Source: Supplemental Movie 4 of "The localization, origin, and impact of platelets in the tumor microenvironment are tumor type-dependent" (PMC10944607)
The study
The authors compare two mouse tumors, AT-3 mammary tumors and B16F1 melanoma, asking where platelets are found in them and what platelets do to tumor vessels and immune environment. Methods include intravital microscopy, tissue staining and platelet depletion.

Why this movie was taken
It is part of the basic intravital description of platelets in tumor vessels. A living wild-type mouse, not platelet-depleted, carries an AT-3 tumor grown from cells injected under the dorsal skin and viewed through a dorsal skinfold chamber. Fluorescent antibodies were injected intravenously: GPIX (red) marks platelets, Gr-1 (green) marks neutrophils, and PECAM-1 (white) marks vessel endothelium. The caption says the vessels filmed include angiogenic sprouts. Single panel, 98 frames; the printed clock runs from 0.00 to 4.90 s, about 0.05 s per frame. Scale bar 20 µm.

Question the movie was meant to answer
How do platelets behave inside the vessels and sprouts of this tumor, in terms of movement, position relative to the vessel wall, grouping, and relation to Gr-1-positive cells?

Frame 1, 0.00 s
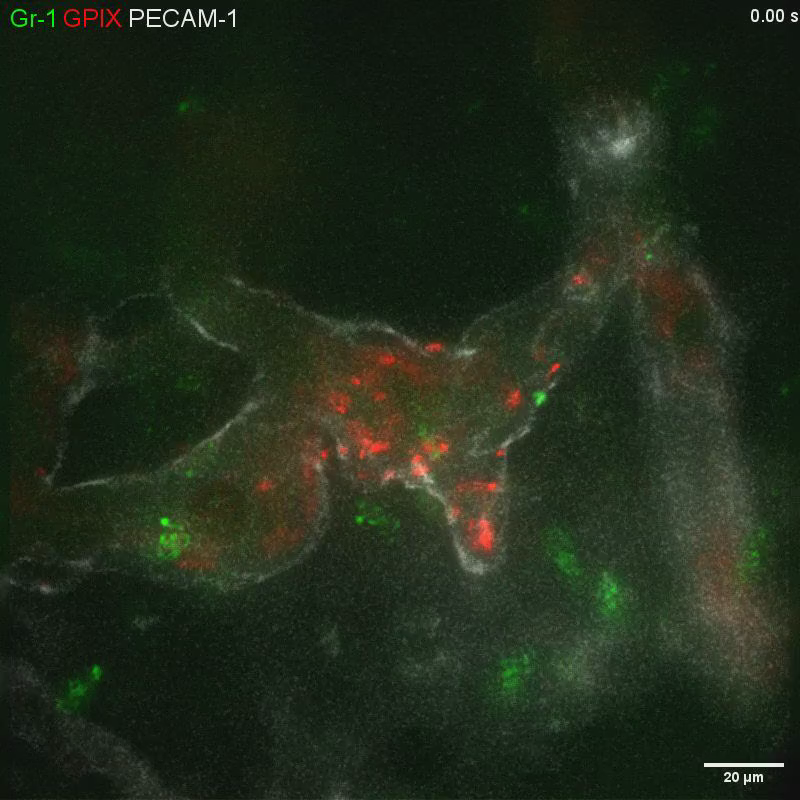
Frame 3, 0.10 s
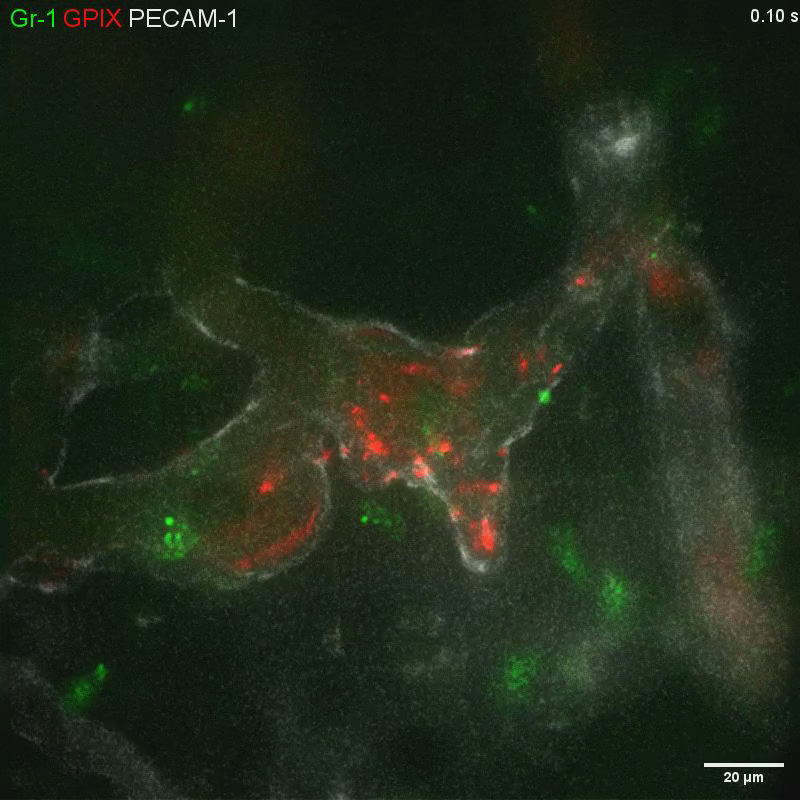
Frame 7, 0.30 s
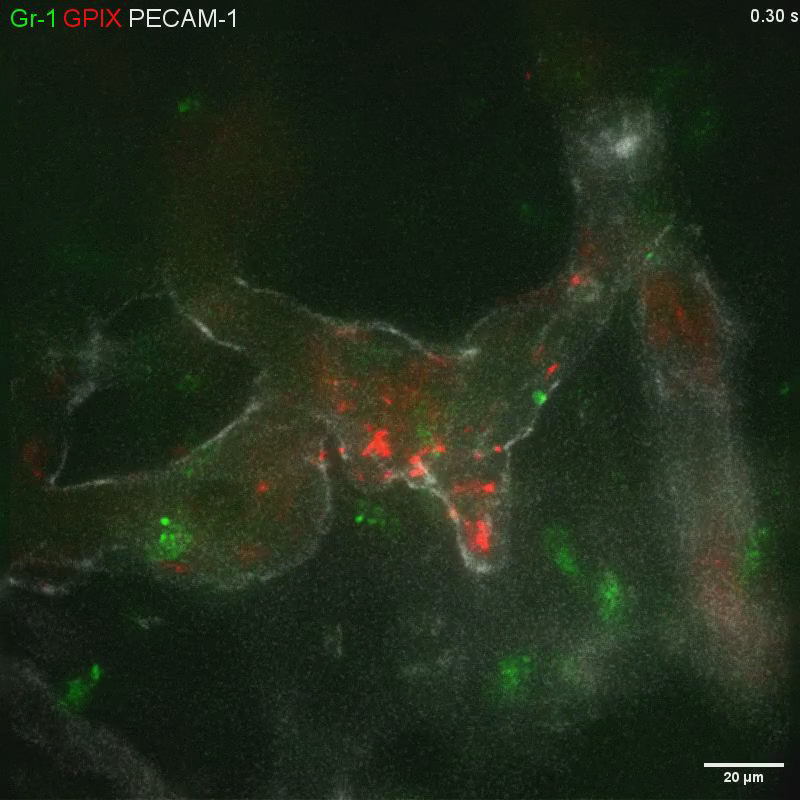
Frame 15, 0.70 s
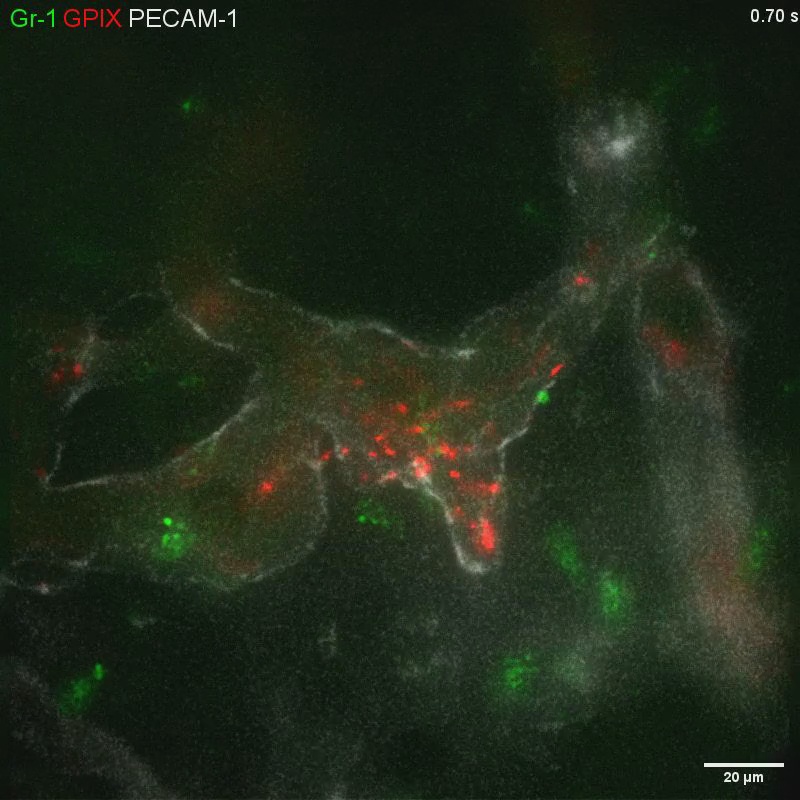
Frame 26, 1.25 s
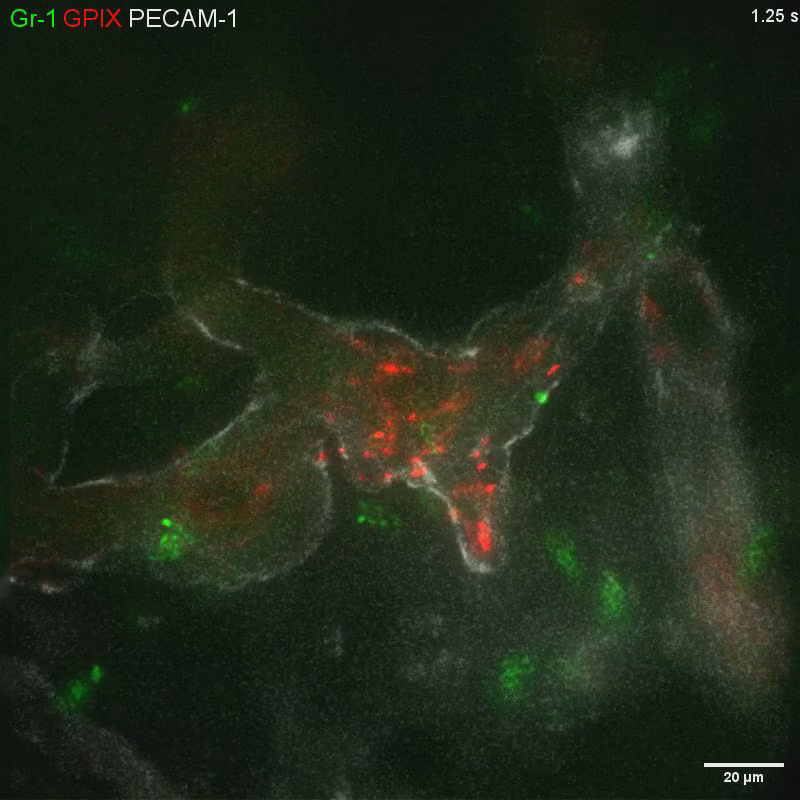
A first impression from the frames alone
Two Gr-1 objects treated as cells look too small to be whole neutrophils. Seen: the wall-lining Gr-1 object is a bright, compact spot only about 3 µm across by the scale bar in every frame, and the passing one is roughly 4 µm. Known: mouse neutrophils are usually larger, and the optical plane may cut only a cap of a cell. Inference: the wall object could be the tip of a transmigrating cell, a rear fragment left on the wall, a neutrophil-derived vesicle or a cap of antibody. This matters because platelets stayed in contact with it for about 0.7 s, and the partner may not be an intact neutrophil.

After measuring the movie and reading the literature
A platelet-sized neutrophil-marker speck sits on tumor vessel wall
In one mouse breast tumor vessel, a single bright spot in the neutrophil-marker color stays fixed on the wall and is only about 2.5 µm wide with no visible cell body beside it, so it may be a neutrophil fragment or a speck of label or natural glow, and should not be counted as a whole neutrophil.

No nucleus, cytoplasm marker, z-stack or isotype control exists, so the identity of the object cannot be settled, and one control went partly against a neutrophil origin.

The first reader thought two Gr-1-positive objects too small for neutrophils. For the one on the branch wall the size holds: one object, present in 98 of 98 frames, unsaturated, round, 2.5 µm wide at half-maximum. Six other Gr-1 objects in the field are 9-11 µm across by a threshold at which it is 4.6 µm. It is close to a wall-bound platelet in size (3.0 by 1.6 µm).

A bright tip could belong to a larger, dimmer cell, so I measured the strongest signal 4-5 µm to the side. It is 0.04 of the peak here and 0.29-0.65 in 7 of 7 larger Gr-1 objects; two faint puncta read about 0.2, near background. The stated microscope is a fluorescence macroscope, in which the rest of a cell should blur into a halo. A cap of a whole cell is the weaker reading, not an excluded one.

The passing object is less secure. Two dim objects cross at about 43 and 63 µm/s, 2-3 µm per frame, with widths of 2.3-3.9 µm. They may be ordinary leukocytes out of focus.

Platelets, more than one, lie beside the wall object in one episode, frames 44-55 within 2.5 µm. None of 16 platelet-free wall sites had so long a run, but 3 of 16 were occupied for as large a share of the movie. Closeness is seen; binding is untested.

The finding was not repeated. Movie 10 has persistent 1.6-2.4 µm Gr-1 puncta outside a vessel; Movie 7 is too coarse. Movie 9, another AT-3 tumor with no Gr-1 listed, also contains compact green spots about 3 µm across. Label debris or autofluorescence is therefore a serious rival.

The passages read in the paper do not discuss the object. Fig. 3 crops this sprout so that it lies under the printed label.

Round neutrophil fragments about 4 µm across at vessel walls are already described in inflammation, as are Ly6G+ vesicles on endothelium. A neutrophil fragment remains the single likeliest reading, about 45%, with label debris or autofluorescence at 35%. What is left as new is a tumor setting, from one object over five seconds. The use is a caution: in this movie, a green spot beside platelets is not by itself a platelet-neutrophil complex.

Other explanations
1) Antibody aggregate, label taken up by an endothelial or perivascular cell, or autofluorescent granule: about 35%. For: green-dominant 2.7-3.3 µm spots in Movie 9 without listed Gr-1 (its green stain is not stated, dextran or autofluorescence are possible); persistent puncta beside vessels in Movie 10; puncta inside stromal Gr-1 objects here. Against: Movie 9 spots rise only 32-58 grey levels above background against about 117 here, though display scaling differs.
2) Tip, uropod or cap of a whole neutrophil crossing the wall: about 15%. For: centred on the PECAM-1 line. Against: 0.04 side signal. Not excluded if the system sections optically more than the Methods state, or the rest of the cell is poorly labelled.
3) Other Gr-1-positive body (apoptotic body, platelet carrying Gr-1 material): about 5%. Its red signal is low when no platelet is near (median 18).
4) Noise, compression, clipping: excluded, 98 of 98 frames, unsaturated.
Passing objects: blurred or partly focused circulating leukocytes are as likely as fragments; cannot tell.

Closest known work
Nearest: PMC13694715 (opened, passages read): confocal intravital imaging of inflamed mouse venules; counts spherical GFP+ neutrophil fragments, average radius about 2 µm (about 4 µm across), in wild type and more in Gpr84-/-. Same: round, much smaller than a neutrophil, at the vessel wall. Differs: genetic reporter, inflammation; our object is somewhat smaller (2.6 µm at half-maximum, 3.9 µm at 20%) and of unproven origin. Left as new: only the tumor setting and one episode of platelets beside it.
PMC10897202 (opened, passages read): Ly6G+ vesicles adhere to or roll along endothelium in endotoxemic mice, aggregates over 3 µm; migrasomes up to 3 µm. Differs: endotoxemia.
PMC7806483 (opened, passages read): tails of migrating neutrophils detach as trails; isolated vesicles 50-600 nm, much smaller.
PMC10431918 (opened by keyword): only a reference to uropod elongation (Hyun 2012) came up.
PMC6954269 (not opened, abstract): neutrophil microvesicles accumulate at arterial sites of disturbed flow.

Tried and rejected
Saturation, noise, repeated frames: rejected. Creeping of the wall object: about 0.6 µm net against a neighbouring platelet, within measurement scatter, undecided. Sizing passing objects by thresholded area: many hits fall on static structures or red platelets; replaced by aligned averages, still motion-limited. First whole-frame detection gave no output and was rerun on a crop. Green changes near the object in a check are tissue shake. Movie 7 as size replicate: too coarse. Green specks in Movie 9 went against a specific Gr-1 reading and lowered the main probability. Platelet-contact enrichment: longest run favors the object, share of time does not.

